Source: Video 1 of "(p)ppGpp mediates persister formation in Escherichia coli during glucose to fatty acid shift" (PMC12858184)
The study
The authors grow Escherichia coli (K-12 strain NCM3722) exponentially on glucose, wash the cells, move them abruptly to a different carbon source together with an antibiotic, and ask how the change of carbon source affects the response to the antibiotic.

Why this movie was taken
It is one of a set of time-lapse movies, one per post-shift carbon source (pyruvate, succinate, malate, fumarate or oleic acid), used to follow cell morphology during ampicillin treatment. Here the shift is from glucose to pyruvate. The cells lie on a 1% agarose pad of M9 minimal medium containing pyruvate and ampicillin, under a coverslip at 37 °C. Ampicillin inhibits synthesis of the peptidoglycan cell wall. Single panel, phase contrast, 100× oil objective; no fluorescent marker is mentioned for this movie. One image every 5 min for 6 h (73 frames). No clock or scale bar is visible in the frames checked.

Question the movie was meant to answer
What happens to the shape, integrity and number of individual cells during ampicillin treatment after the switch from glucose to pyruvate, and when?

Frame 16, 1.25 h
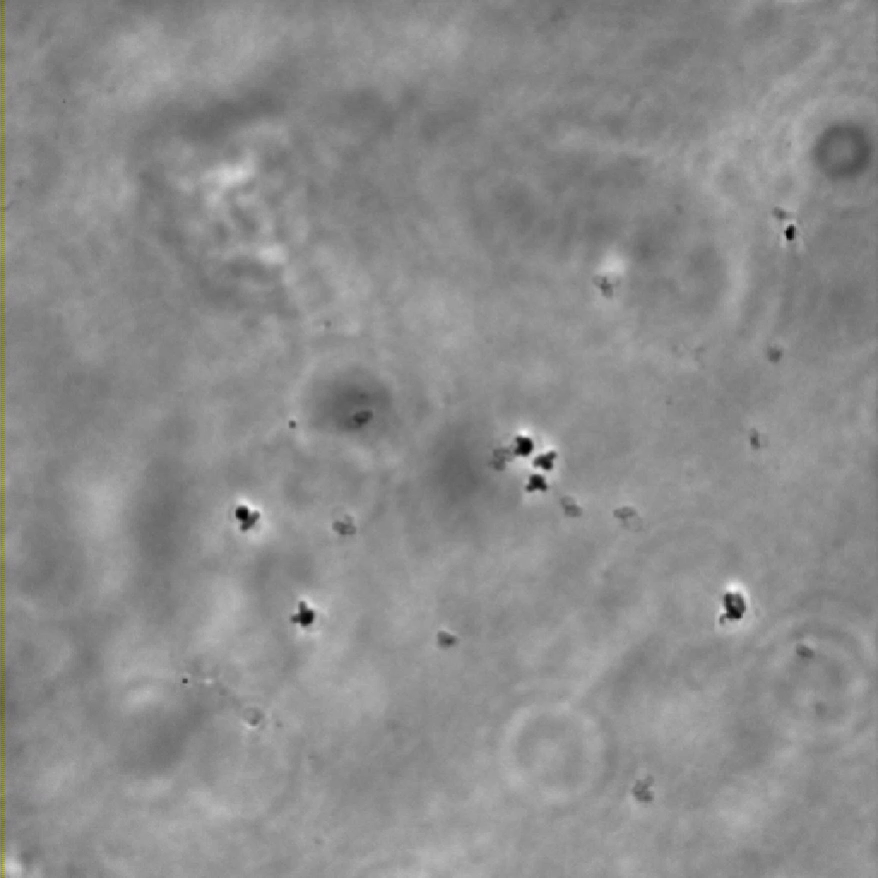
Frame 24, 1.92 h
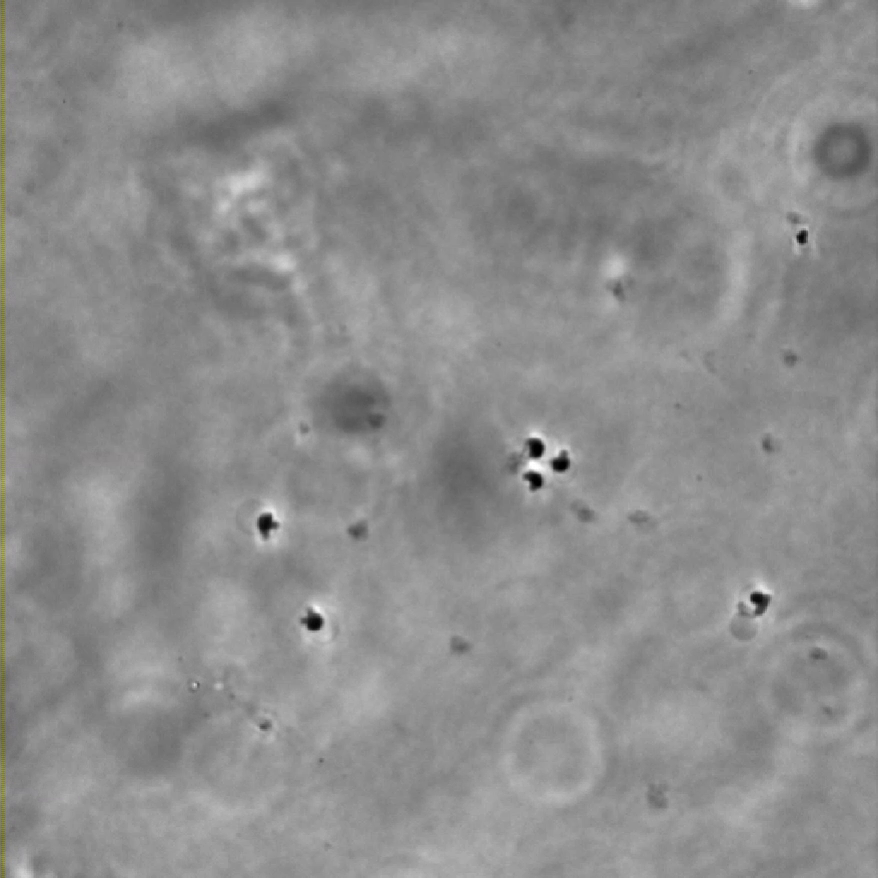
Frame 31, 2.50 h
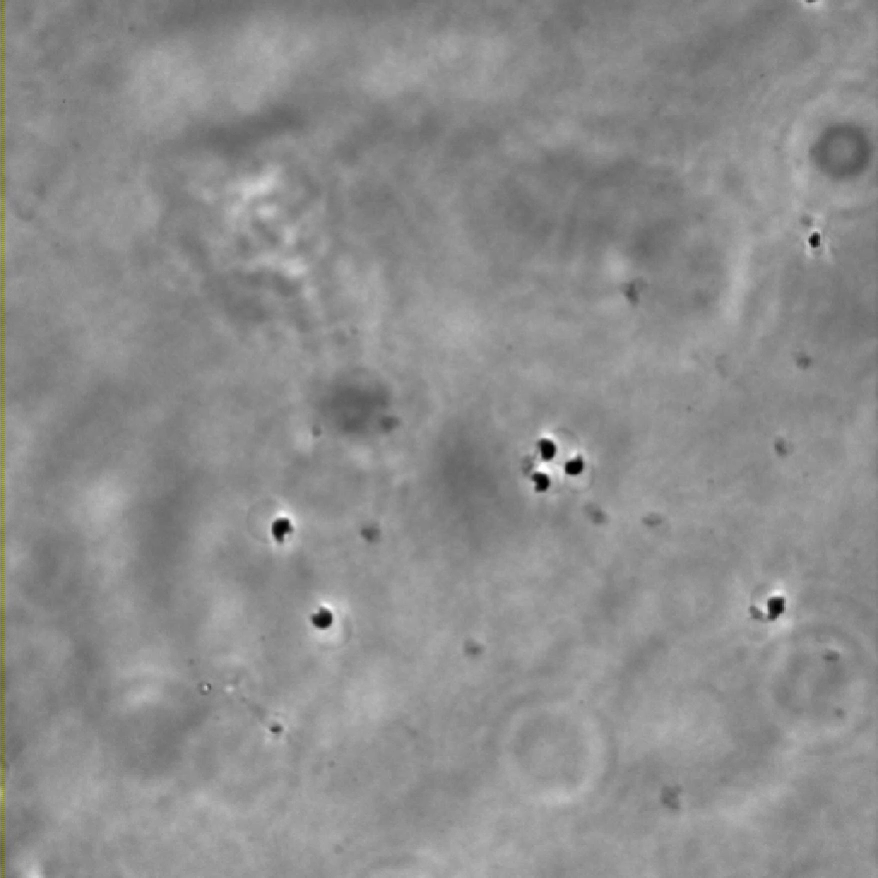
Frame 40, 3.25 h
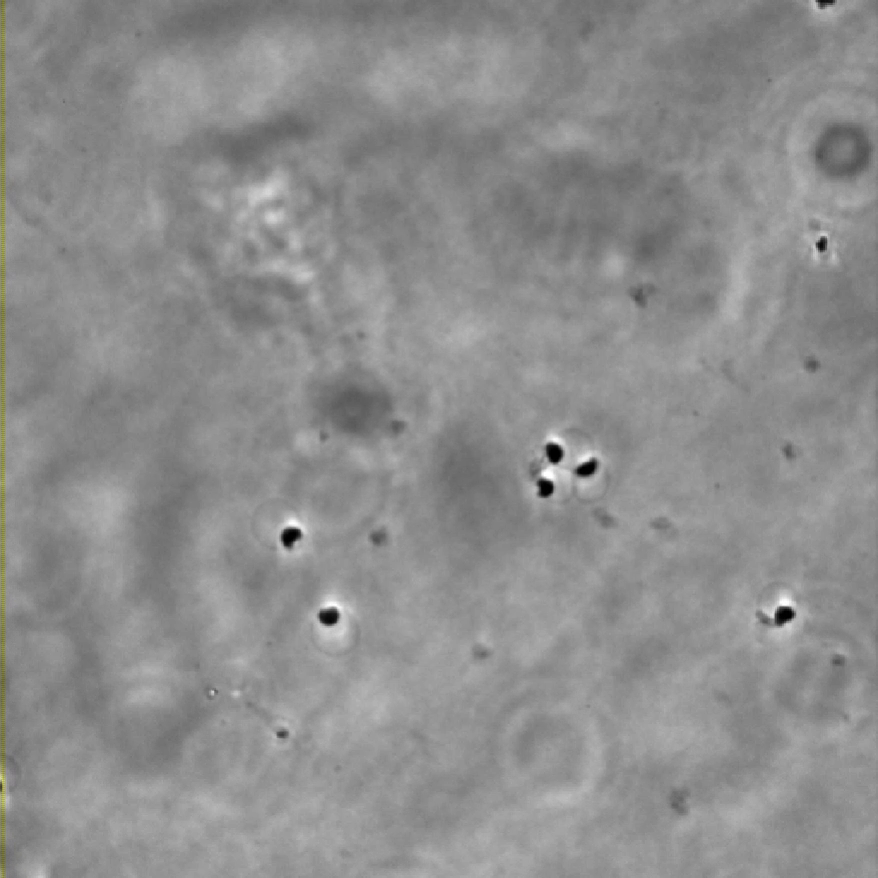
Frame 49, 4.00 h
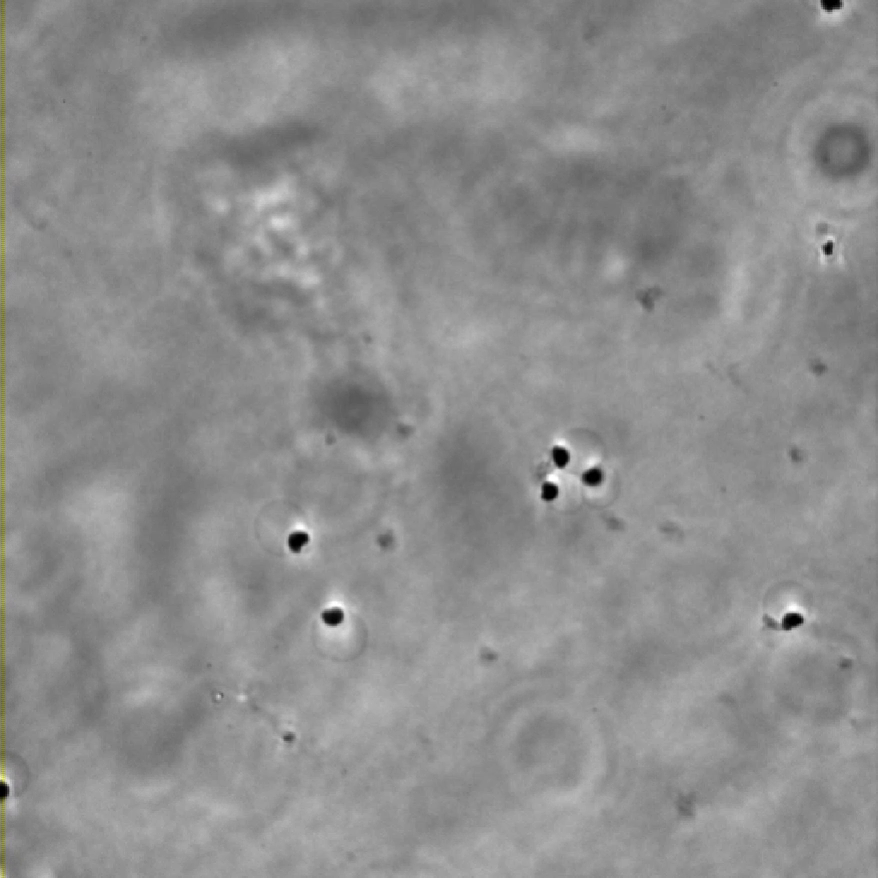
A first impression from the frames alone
Two bulged cells creep toward each other while the ghosts keep their spacing. Seen: read roughly from the contact sheets, the dense bodies of the two lone cells close from about 50 to about 30 panel pixels between 1.17 and 6.00 h, gradually rather than in a jump. The distances between three ghosts stay constant within about a pixel, so field drift cannot explain this. Relative to the ghosts, each body moves by nearly one rod length. The upper body moves away from its vesicle, which lies on its far side, and the lower body moves away from its vesicle below. The surviving member of the pair also shifts slightly away from its vesicle. Inference: the inflating vesicle probably displaces the dense body across the pad, a slow growth-driven translocation without motility. The lysed remnants stay stuck, so the dense bodies are not firmly anchored. Earlier notes described off-centre bodies but not net travel relative to fixed neighbours. With two cells, the convergence may be chance vesicle orientation; capillary attraction in the liquid film is an alternative.

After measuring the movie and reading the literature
Swelling bacteria shift their dark contents sideways
In one ampicillin movie two neighbouring bacteria each grew a pale balloon while their dark bodies moved about one and a half rod lengths closer together; most ballooned cells counted moved away from their own balloon early on, but not all did, and the cause was not tested.

First, what is missing: no membrane marker, depth information or swelling-blocked control exists, so the cause is inferred. Detrended motion follows balloon radius strongly in only one of six cells of this movie, moderately in a second.

What is seen is firm. After the shift to pyruvate with ampicillin, most cells lyse to pale, flat ghosts; a few round up and grow a pale balloon with a dark body at one side. With frames registered on seven ghosts, the bodies of the one lone pair approach from 117 to 71 px, about one and a half rod lengths, in small steps and independently of threshold. Over frames 31-73 ghosts move at most 1.3 px and a dense body without a balloon 1.6 px. Rounding of rod stumps accounts for part of the early approach, not for the last 29 px.

Direction broadly fits balloon growth. Five of six bodies move away from their own balloon, or four of five without a poorly fitted one; T2 moves the other way. All three trio pairs separate, and an isolated cell also moves, against general attraction. In the fumarate movie seven of seven cells tracked before a sudden slip move outward, six by more than 3 px; afterwards only five of nine do, mostly by about 2 px, although balloons still grow. The slip, frames 41-42, carries several ballooned cells some 100 px while ghosts stay. Ghosts are therefore an imperfect reference for loose cells. The other three movies show no large balloons in the sampled frames.

I prefer the reading that the dense body is cytoplasm held at the wall of a swelling envelope. By the end it lies within the balloon outline in 12 of 15 fitted cells (4 of 6 pyruvate, 8 of 9 fumarate). Early, however, it sticks out in 8 of 8 pre-slip fumarate cells and 4 of 6 pyruvate cells, more like a side bulge, so an external push remains possible. The upper balloon stays near the old cell position, but most do not; the lower cell shifts as a whole too. I give the preferred form 55%, growth-driven motion of some form 75%.

The source paper reports lysis only; all four figures and the supplement were opened. Its nearest precedent, PMC7991099, shows penicillin-treated E. coli as large spheres with vast periplasm. What remains new is a measured displacement in a few cells: a real but modest consequence of a known kind of swelling.

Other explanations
1. Vesicle outside the body pushes it across the pad (the reader's form), about 20%. For: the same outward motion, and early bodies protrude by up to 10.6 px, near the 13 px expected for external contact. Against: later overlap within 2.5 px of internal tangency in 12 of 15 cells; but in 2D an overlying body would look the same.
2. Attraction between cells, including capillary, about 5%. For: the pair approaches. Against: all 3 trio pairs separate (30 to 42, 32 to 38, 32 to 53 px, frames 25-73) and the isolated right cell moves 10 px. Not tested directly.
3. Loose cells moved by flow or pad slip relative to ghosts, about 10%. For: in fumarate, frames 41-42, several ballooned cells jump together by about (67, 77-90) px while ghosts and one ballooned cell (h) stay, so ghosts are an imperfect reference. Against: main-movie bodies move in different directions without a common jump.
4. Rounding alone: explains part before frame 25, not 29 px after frame 31.
5. Drift, focus or threshold: about 1%; stable ghosts and threshold-independent distances.
Remaining probability: combinations or unknown.

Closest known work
PMC7991099 (opened, passages), nearest: penicillin-treated wild-type E. coli become large spheres with a vast periplasmic space at 1.1 um ceiling height. Same: structure. Different: osmoprotective medium; no displacement relative to fixed neighbours in the passages read. Left as new: only the measured displacement, in a few cells.
PMC8372035 (opened, passages): bulging and swelling of E. coli before beta-lactam lysis; minutes, ending in lysis.
PMC5487896 (opened, passages): Thermosipho cells translocate into inflating outer-membrane balloons; other organism, no antibiotic.
PMC8853513 (opened, passages): beta-lactam spheroplasts held by outer membrane in Enterobacterales; no displacement found.
PMC7582836 (opened, passages): spheroplast enlargement; outer membrane synthesis outpaces inner in Deinococcus; vacuoles as another identity of a pale space.

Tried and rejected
- Drift: rejected by ghost registration.
- Mutual attraction as a general rule: 3 of 3 trio pairs separate.
- Raw displacement-radius correlation as proof: fell to 0.97, 0.62, 0.25, 0.41, -0.08, -0.28 after detrending.
- 'Balloon stays centred on the old cell': holds for upper, not in general.
- 'Body always internally tangent': holds late in 12 of 15 cells, fails early.
- Earlier pooled count of 11 of 14 fumarate segments replaced by the separate counts 7 of 7 before and 5 of 9 after the slip.
- Removing the mean motion of the other post-slip cells: still 5 of 9 outward.

